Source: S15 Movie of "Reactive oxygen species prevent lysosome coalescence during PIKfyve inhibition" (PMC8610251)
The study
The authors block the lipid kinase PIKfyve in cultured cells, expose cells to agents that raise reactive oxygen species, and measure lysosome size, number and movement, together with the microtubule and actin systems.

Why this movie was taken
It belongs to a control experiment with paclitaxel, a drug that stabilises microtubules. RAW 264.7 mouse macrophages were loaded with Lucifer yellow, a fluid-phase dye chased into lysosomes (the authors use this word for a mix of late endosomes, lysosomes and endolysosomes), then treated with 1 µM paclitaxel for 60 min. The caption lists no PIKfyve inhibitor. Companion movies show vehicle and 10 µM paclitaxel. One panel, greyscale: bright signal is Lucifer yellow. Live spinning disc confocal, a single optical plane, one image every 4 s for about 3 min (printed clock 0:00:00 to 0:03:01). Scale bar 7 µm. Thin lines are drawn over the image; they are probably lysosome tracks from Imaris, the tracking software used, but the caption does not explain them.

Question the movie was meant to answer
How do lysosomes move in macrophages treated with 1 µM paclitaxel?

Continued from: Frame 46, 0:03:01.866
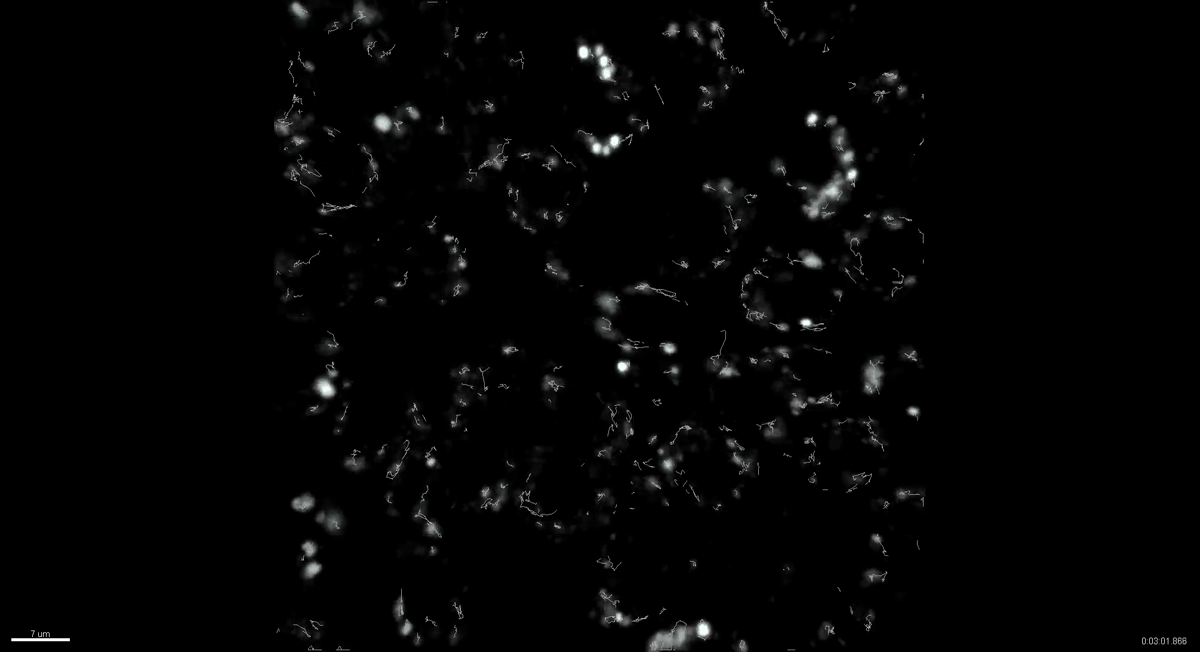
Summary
These macrophages have loaded lysosomes with Lucifer yellow swallowed from the medium. Lysosomes normally travel on microtubules, pulled by kinesins and dynein; paclitaxel stabilises those tracks. After 60 min at 1 µM, lysosomes stay dispersed and mostly jiggle within small territories, shifting typically about 0.4 µm in 20 s. A minority make short, stop-start excursions. Along the lower rim of one probable nucleus, a lysosome shifted about 1.6 µm by 0:44, went back about 2.7 µm by 1:08 at up to 0.2 µm/s, paused to 1:28, slid about 2 µm by 1:49, then crept back roughly 2 µm by 3:01. A smaller body parted from it at 1:24, ran about 2 µm along the rim at up to roughly 0.25 µm/s, and settled. Another lysosome on the opposite rim crept about 3 µm in total between 0:00 and 2:25. Clusters persisted while their members rearranged; a tight contact at 2:21 had opened by 2:25, so completed fusion was not seen. Runs, pauses and reversals arise from opposing motors alone in a purified system (PMC10662051), and tethers or crowding could add to the pattern, but microtubules and motors were not imaged here.

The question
In 1 µM paclitaxel, lysosomes keep moving, mostly by confined jiggling, with some slow, reversible excursions of about 1 to 3 µm. The 0:44, 1:08, 1:49 and 2:25 frames show the rim lysosomes displaced while most others remain near their starting places. The pace did not clearly change across the field: the quieter moments belonged to individual lysosomes. The companion movies give no sign that paclitaxel slows them. Tracked alike, lysosomes moved on average about 0.49 µm in 20 s here, 0.45 µm in 10 µM paclitaxel, and 0.40 and 0.44 µm in two vehicle movies; with nocodazole, which depolymerises microtubules, they moved about 0.37 µm. These are single fields, and the nocodazole movie is displayed differently, so the small excess over vehicle should not be read as a speeding effect. Sampling every 4 s in one optical plane misses faster runs and movement in depth. Pooled track statistics from many cells are needed.

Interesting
1. Two lysosomes overlapped on the nuclear rim, then parted at 1:24 and moved in opposite directions by 1:49. This could be a brief contact with exchange of contents, simple overlap, or fission. The parting is clear; confidence in contact or fission is low. Two-colour sequential dye loading with a membrane marker, imaged rapidly in three dimensions, would separate these.

2. Clustered lysosomes rearrange yet stay together. The crescent lasts throughout, and one very bright group shifts about 2 µm, mostly after 1:49, without dispersing. This could mean tethers, shared microtubule bundles or crowding. The persistence is clear; the cause is uncertain. Tubulin imaging, HOPS depletion and actin disruption could separate these.

3. Adjacent lysosomes differ greatly in brightness, and several brighten or fade abruptly. Dye load could vary with age or fusion history, while rapid changes are probably focus. Confidence is moderate for focus and low for load. Rapid volumetric imaging and two-colour sequential dye loading would distinguish them and detect content mixing.

